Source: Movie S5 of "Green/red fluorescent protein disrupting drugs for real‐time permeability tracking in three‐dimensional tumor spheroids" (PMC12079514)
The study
The authors grow tumour cells that make fluorescent proteins as three-dimensional spheroids, add small-molecule enzyme inhibitors, and use live automated microscopy to follow the fluorescence over time, as a possible way to study how drugs enter tumour-like tissue.

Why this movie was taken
It belongs to a set comparing three covalent EGFR inhibitors (osimertinib, afatinib, neratinib) in spheroids; this one is osimertinib. The cells are Cal33, a human head and neck squamous carcinoma line expressing eGFP (green). For this comparison the text gives 96-h-old spheroids, about 2000 cells seeded per well, and 0.03 mg/mL drug; the movie caption does not repeat these values. Single panel, GFP channel only, no brightfield, LionHeart FX automated fluorescence microscope. The printed clock runs from 0:00:00 to 5:00:00 (h:min:s) over 21 frames, so about 15 min apart if evenly spaced. Scale bar 1000 µm.

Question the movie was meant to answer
Does the GFP signal of the spheroid change during 5 h with osimertinib, and if so, when and in which parts of the spheroid?

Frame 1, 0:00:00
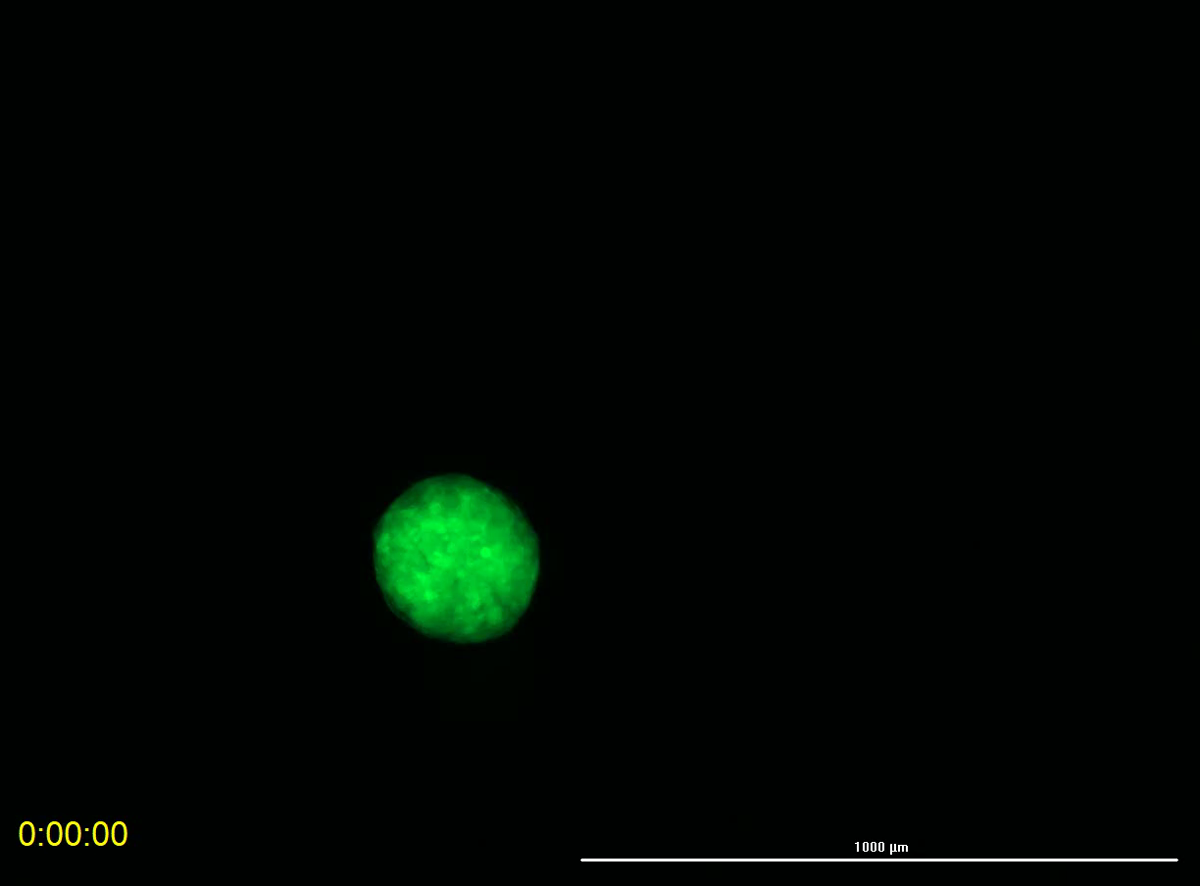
The system is a ball of Cal33 carcinoma cells, held together by cell-cell adhesions and packed into a compact microtissue about 280 µm across. Each cell makes eGFP, a stable protein that normally stays inside while the plasma membrane is intact. The signal therefore reports how much folded, fluorescent eGFP the cells hold; it does not report EGFR activity. Cal33 expresses EGFR strongly and is partly sensitive to blocking it (gefitinib half-inhibits growth at about 6 µM, PMC2394392), and osimertinib covalently binds a cysteine in the receptor's kinase pocket. The stated dose, if used here, is roughly 60 µM, far above what EGFR inhibition usually needs, so off-target toxicity is possible. The drug must diffuse inward past cells that bind and trap it, so outer cells should meet it first. If it makes cells leak, acidify or lose eGFP, dimming might trace its path from rim to core.

At time zero the fluorescent mass looks intact: its outline is nearly smooth and round, and eGFP fills it throughout. The brightfield view of the same spheroid (Movie S6) shows small rounded bodies with little or no eGFP already clinging to the surface, so a few loose or dead cells precede any change in this movie. Brighter patches and a few rounded, cell-sized spots probably reflect uneven expression or cell packing. The dimmer rim is not evidence of drug action, because in widefield imaging the edge of a sphere has less tissue in the light path.

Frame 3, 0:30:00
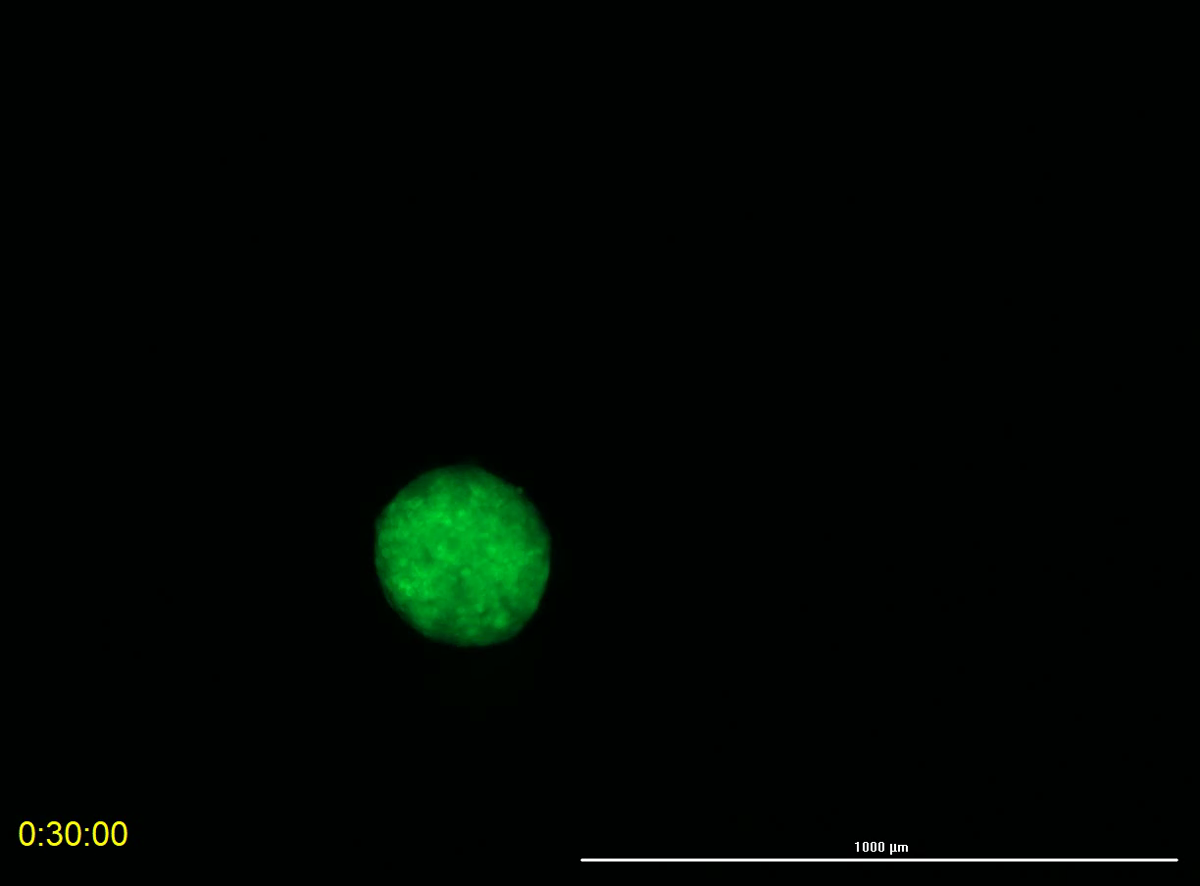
The spheroid swells in the first 15 minutes and dims because the same eGFP spreads through more space, not because cells have yet lost it. Its diameter grows from about 284 to 303 µm and then holds, roughly 20% more volume if it expands equally in all directions. Landmarks inside the tissue move apart by a similar 7-9%, so the tissue really expands. Over those 15 minutes the summed fluorescence changes by only about 1%. From 0:15 to 0:30 it falls by about 5%, so net eGFP loss is just beginning.

Division is far too slow for this, so the cells have probably taken up water, or the tissue has loosened as contractile tension or adhesion relaxed. Spheroids given afatinib or neratinib in the companion movies widen as much over the same 15 minutes, so the initial swelling is not specific to osimertinib. Handling, a change of medium or a shared effect of the drug solutions could cause it.

The bright central patches and rounded cells fade with the rest, with no clear rim-to-core front. Many patches keep their relative positions, so the tissue stays cohesive. A small bump now protrudes from the surface, perhaps a bleb or a loosely attached cell.

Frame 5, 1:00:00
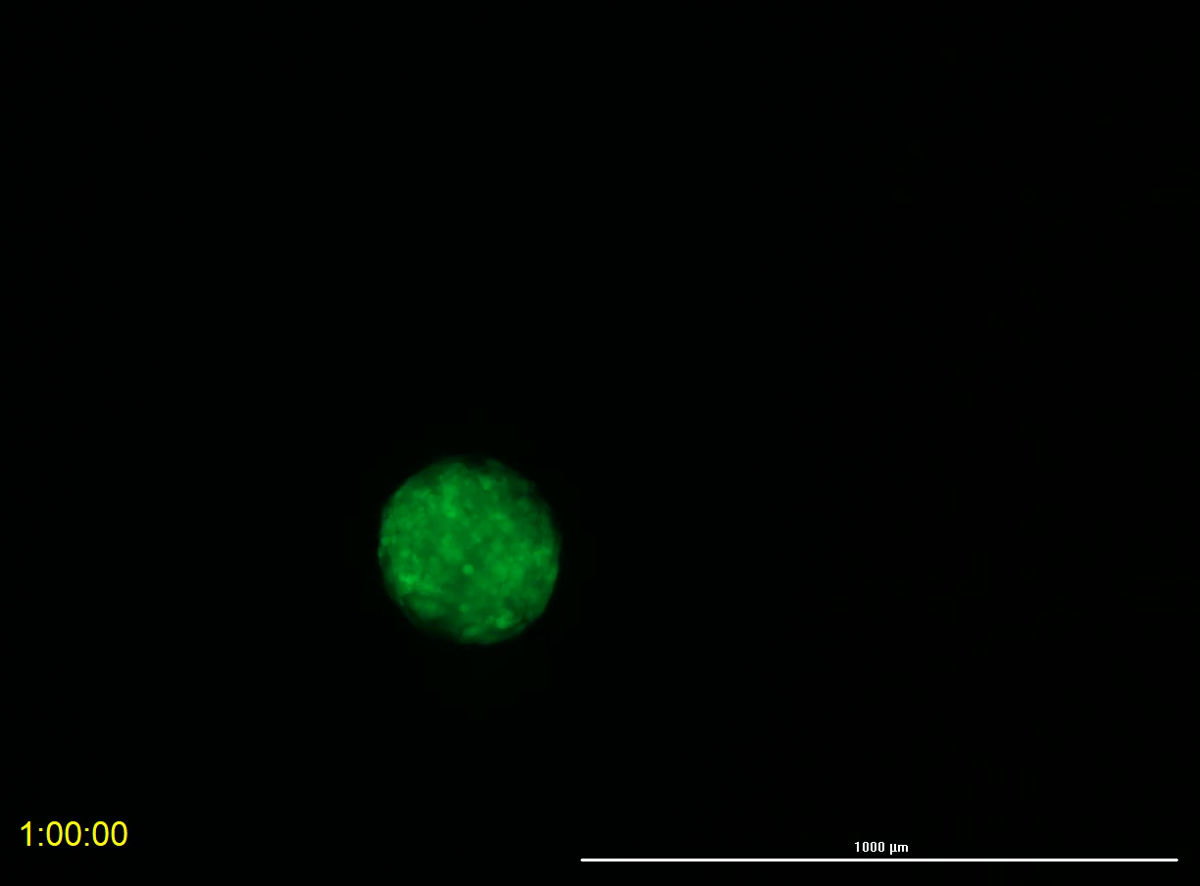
The spheroid now loses eGFP fluorescence in earnest, and the loss is becoming uneven from cell to cell. It has widened only slightly, to about 310 µm, yet its summed fluorescence falls by about 17% between 0:30 and 1:00, so dilution by swelling cannot explain the dimming. Cells are probably leaking eGFP through damaged membranes or quenching it by acidification. Bleaching is unlikely to be the main cause if the exposures match: the afatinib spheroid in the companion movie, filmed at the same intervals, loses only about 3% over this half hour. Focus drift could still contribute.

Darker gaps now separate brighter patches, and by 1:00 stretches of the margin look dim and ragged, so outer cells may be failing or loosening first. The centre dims as well, but this does not show that the core is affected: widefield light there also passes through the outer layers above and below. A rounded cell about 18 µm across near the middle drops by only about 15% while the tissue around it drops by about 30%, suggesting that it still retains eGFP; whether it is dying, dividing or detaching is unclear. The earlier surface bump is no longer distinct, yet most patches stay in place, so the tissue remains cohesive.

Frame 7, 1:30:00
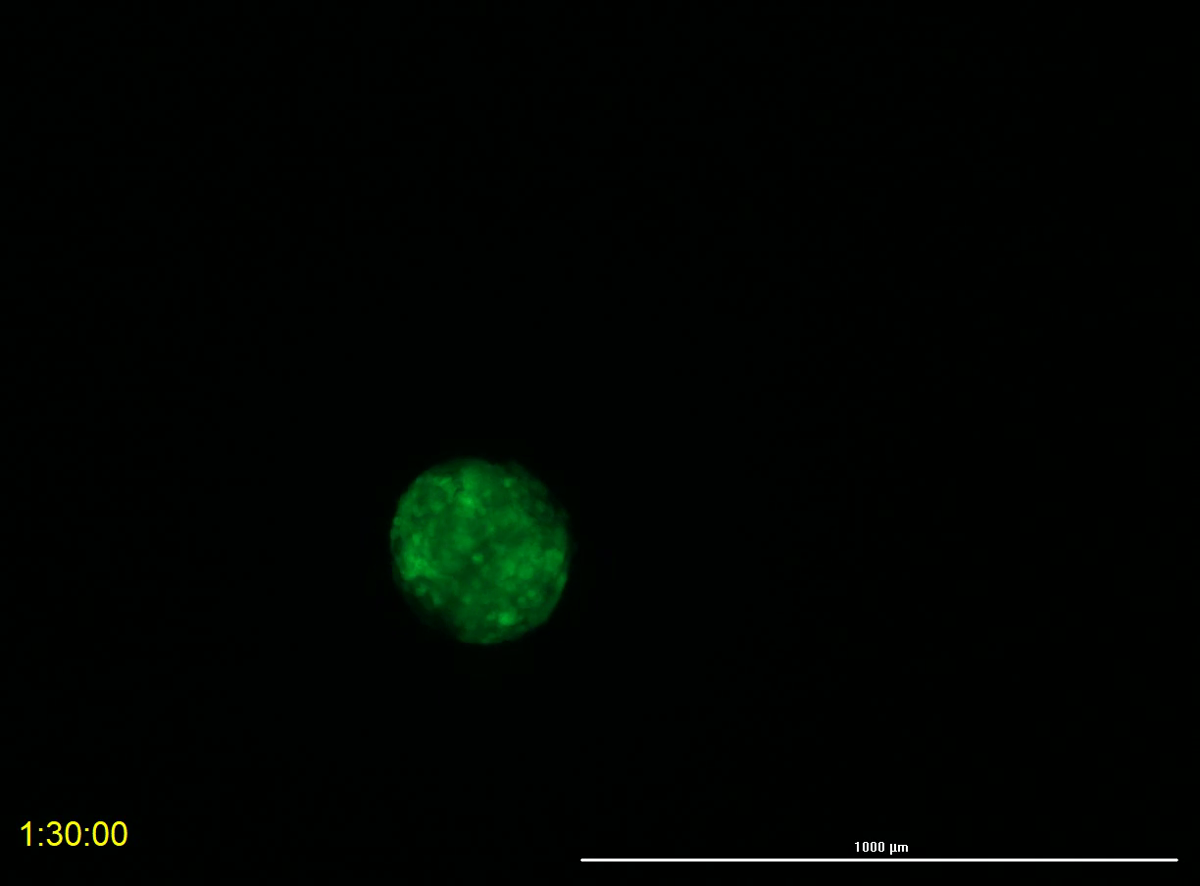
The spheroid's cells keep losing eGFP, but unevenly, turning a fairly even tissue into a mosaic of dim regions and cells or clusters that still hold the protein. The summed fluorescence falls by about another 20% in this half hour. Diameter stays near 305-310 µm, so swelling has levelled off and further dilution by expansion cannot explain this loss. A slight focus change could contribute, but uniform bleaching would not leave bright clusters near the margin while the tissue between them darkens. Cells probably differ in when their membranes leak or their cytoplasm acidifies, or in how much eGFP they started with.

One stretch of margin has faded so far that its edge is hard to trace, while other margins stay fluorescent, so the loss is not an even ring moving inward. Rounded, cell-sized spots stand out more. For the rounded central cell the reason is a weaker haze: its total brightness falls, but its excess over the tissue around it stays the same, so the cells above and below it are losing eGFP while it keeps its own. Between 1:15 and 1:30 the whole spheroid turns by about 9°, carrying its pattern of bright clusters with it. The tissue therefore still moves as one cohesive body.

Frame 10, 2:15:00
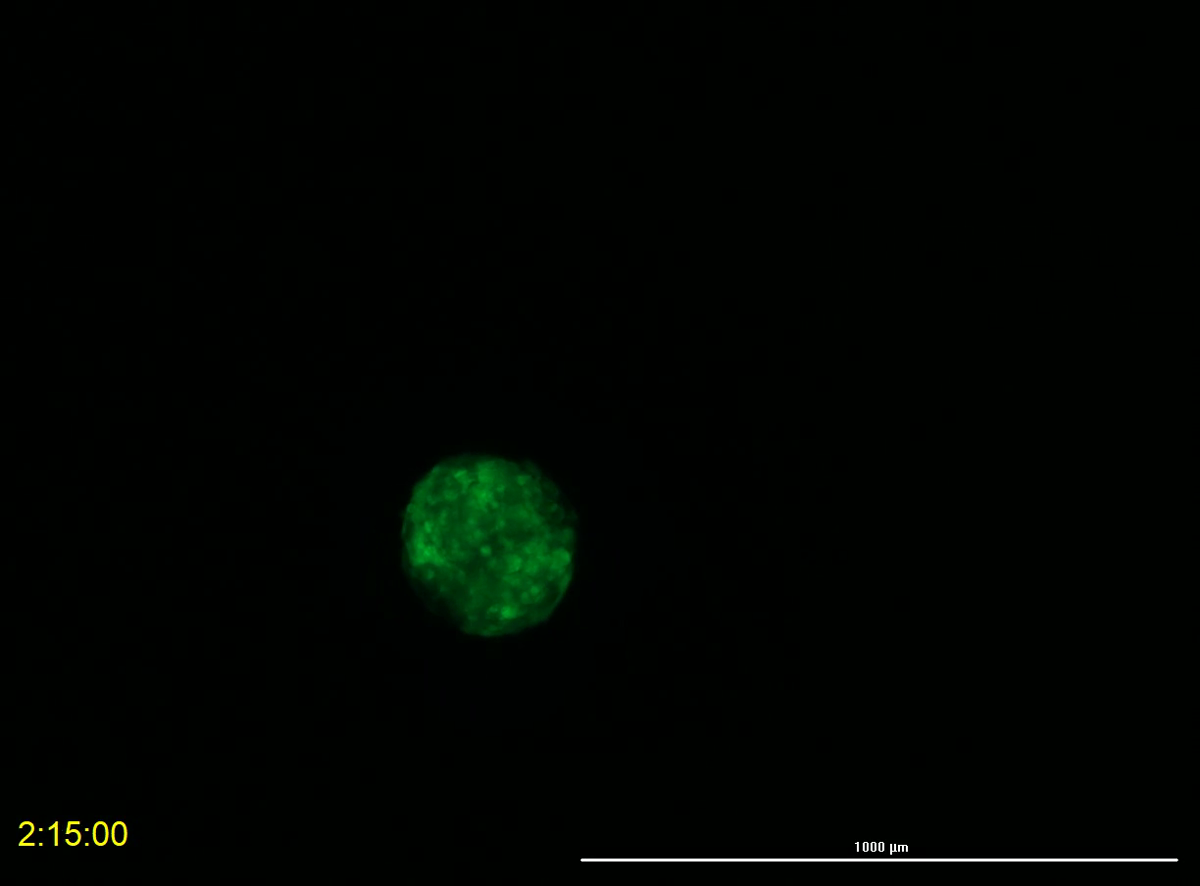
Cells near the margin keep losing eGFP, while inner and marginal clusters hold on to much of theirs. Beside the stretch of edge that had already faded, several rounded cells dim one after another between 1:30 and 2:00, so this dark zone now reaches further into the visible tissue. On the opposite side, marginal cells persist as faint, ring-like ghosts outside the brighter mass. The fluorescent outline narrows from about 306 to 297 µm. Most of this is real contraction: bright landmarks inside the tissue draw together by about 2%, and the brightfield edge of the same spheroid (Movie S6) shrinks by about as much. Edge fading supplies the rest. The swollen tissue is thus compacting again, perhaps because damaged cells lose volume.

Cell-by-cell fading beside cells that stay bright fits membrane permeabilisation, which would let this small soluble protein escape. Local acidification remains possible, and without a membrane-integrity dye the two cannot be separated. Loss from the edge fits drug exposure from outside, but its patchiness argues against a simple, even diffusion front.

The central rounded cell stands out more strongly against its dimming neighbours, so it has kept its eGFP. Loss slows after 2:00, and clusters keep their relative positions, so the spheroid remains cohesive.

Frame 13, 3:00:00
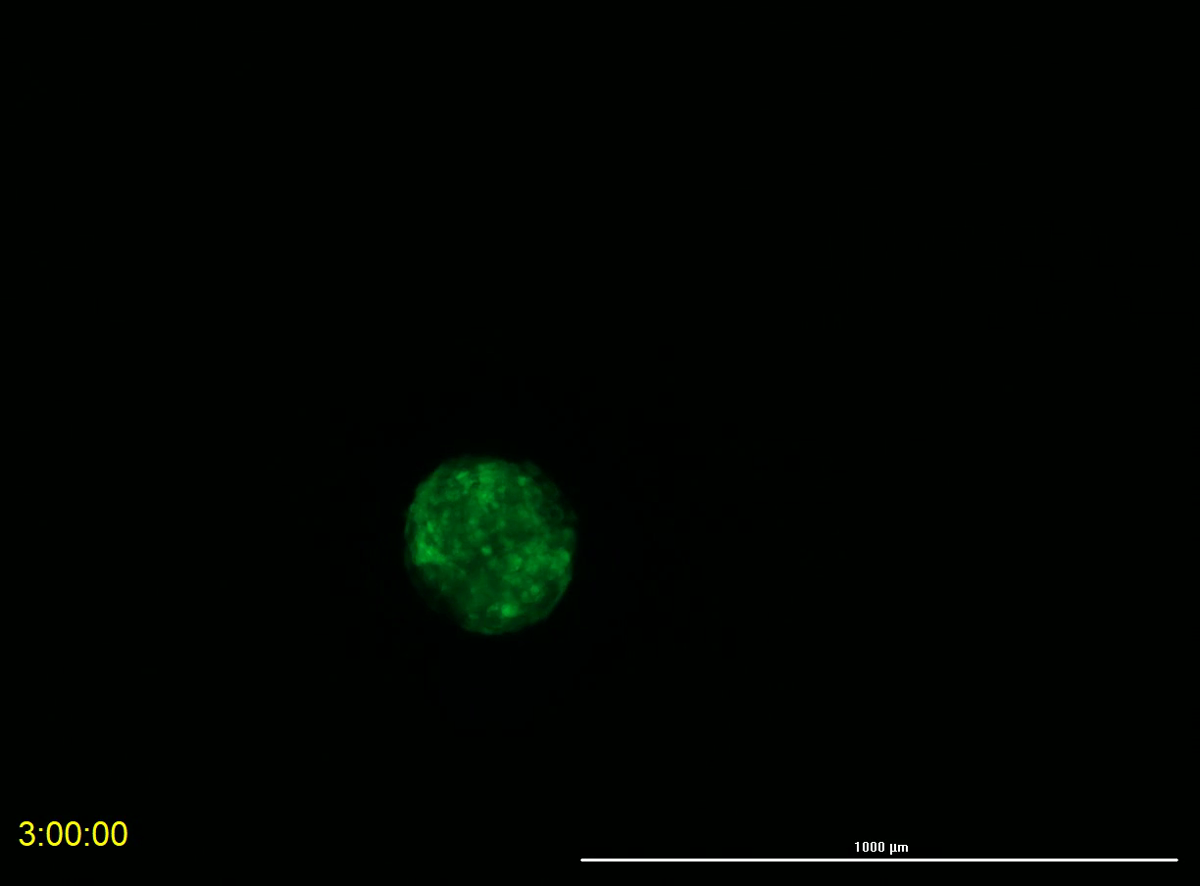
The spheroid enters a slower phase: most cells that still hold eGFP at 2:15 keep it through 3:00, including the rounded central cell and the bright clusters near the margin. Loss continues locally, and it is abrupt. A rounded cell bordering the dark stretch of margin stays steady until 2:30, drops by about a quarter by 2:45, and then holds its new level; a few others near the margins and one farther in do the same at different times. Such one-step falls, each within 15 minutes, fit membranes giving way cell by cell better than a gradual drain. On the opposite side, edge cells persist as faint rings, so they have lost most of their signal without visibly detaching.

The slowdown weakens bleaching as the main cause of the early drop, since repeated similar exposures should keep removing a similar fraction, yet several bright clusters stay within a few percent. The most easily permeabilised or most exposed cells probably lost eGFP first, leaving cells that are more resistant or better shielded. Retained eGFP does not prove that these cells are healthy or drug-free.

The fluorescent outline narrows from about 297 to 290 µm, and internal landmarks draw together by nearly 2%, so the tissue keeps contracting while it fades at the edges. It remains cohesive, and no new inward front appears.

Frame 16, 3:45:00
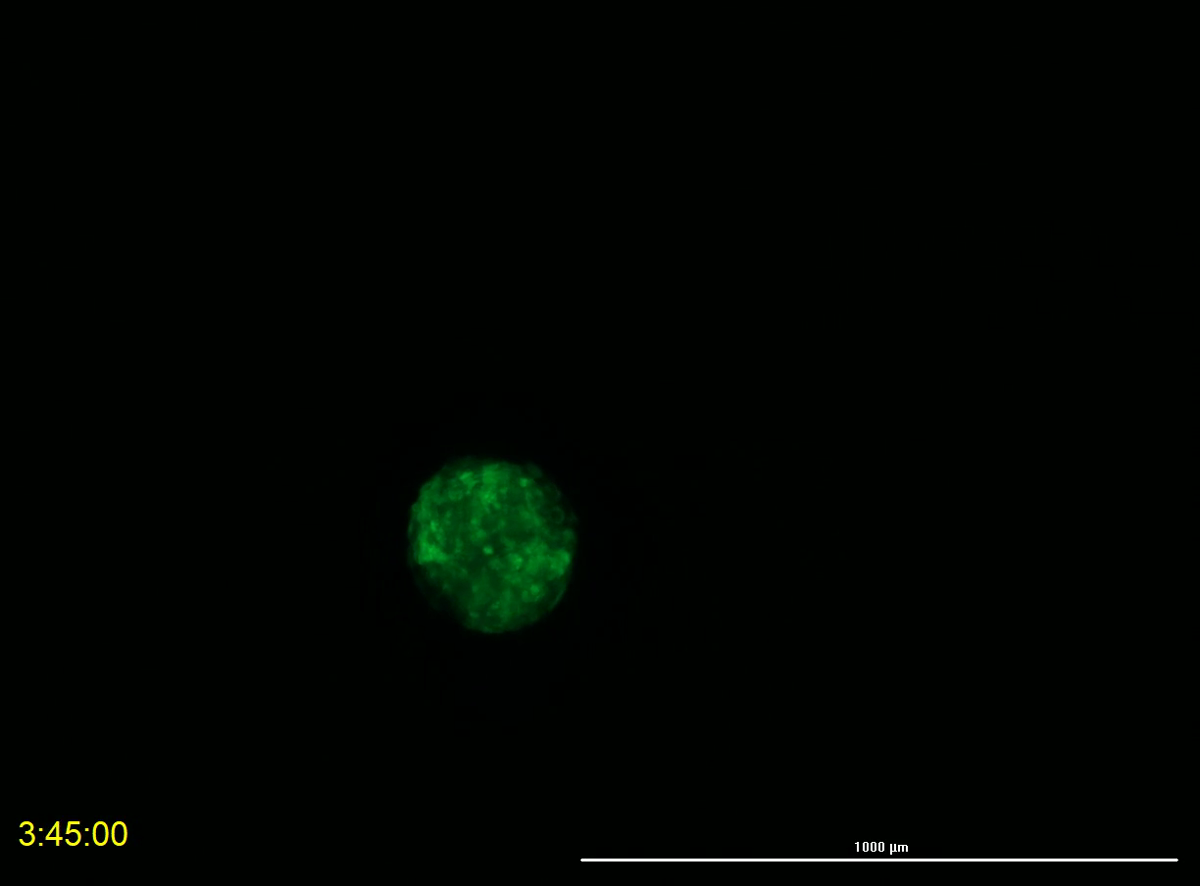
Late eGFP loss now happens in individual cells or small groups rather than across the whole spheroid. The clearest case is a bright patch just inside the margin, roughly 25-30 µm wide and so probably one or a few cells. It dims in steps from 3:00 and by 3:45 barely stands out from the tissue around it, while the rounded central cell and the larger marginal clusters keep their signal. Bleaching or a global focus change should have affected these too, so the cause is probably local.

Single cells elsewhere fall in one step. A cell at a nearby margin loses about half its brightness between 3:00 and 3:15, down to the level of its surroundings, and others farther in follow between 3:30 and 3:45; each is steady before and after. Membrane rupture often empties a cell of soluble eGFP within minutes, and in other GFP-expressing carcinoma cells loss of the signal goes with membrane damage, while early apoptotic cells keep it (PMC6100089). The stepwise fade of the larger patch therefore fits a few overlapping cells failing in turn better than one slow leak, although gradual acidification or a small move out of focus is possible. Bright cells can thus still fail late, so earlier retention was not lasting resistance. Ghost-like edge cells stay attached, the tissue contracts by nearly another 2%, and no inward front appears.

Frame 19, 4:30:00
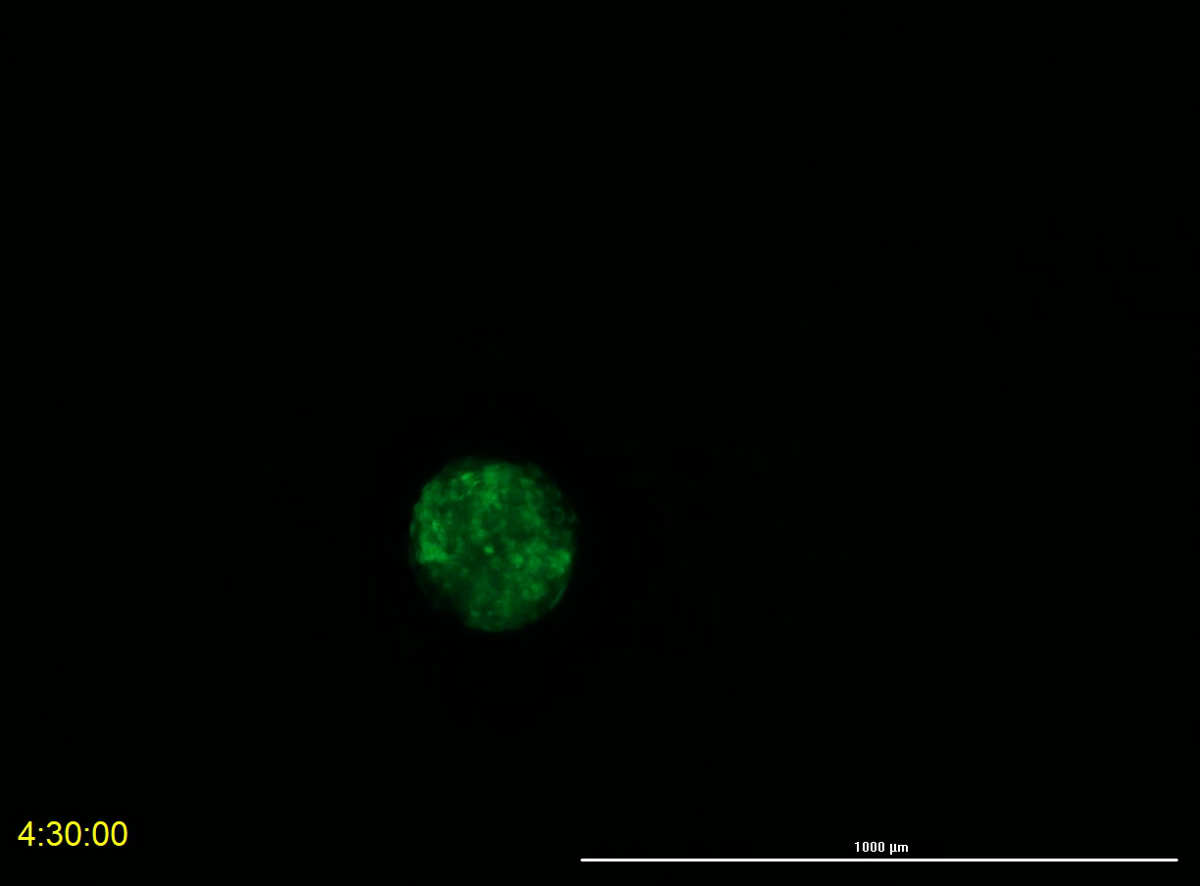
The spheroid is still losing eGFP, slowly and without reaching a plateau. Its summed fluorescence falls by about 7% between 3:45 and 4:30, and nearly all of the inner tissue dims by a few percent, so a weak general loss now runs beneath the local ones. Slow leakage from many cells could cause it, as could slight bleaching or focus drift.

Larger falls stay confined to single cells. One in the bright group between centre and margin drops by about a quarter between 3:45 and 4:00; a bright cell beside the ring-like edge cells holds steady until 4:15, then drops by about a quarter by 4:30. Tissue near the pole beside the dark stretch of margin also falls by about a fifth in one interval. These abrupt, unsynchronised steps continue at much the same pace as before, as if each cell's membrane fails at its own time. The central rounded cell barely changes.

The ring-like edge cells keep their shape and place. Their faint outlines suggest that some cell structure or residual eGFP persists after most of the signal has gone, so dimming here does not mean disintegration or shedding. The outline narrows only slightly, from about 284 to 281 µm, with contraction slowing and no inward front. The surviving cells may be better shielded or more tolerant, or failing more slowly; retained eGFP cannot show whether osimertinib has reached them.

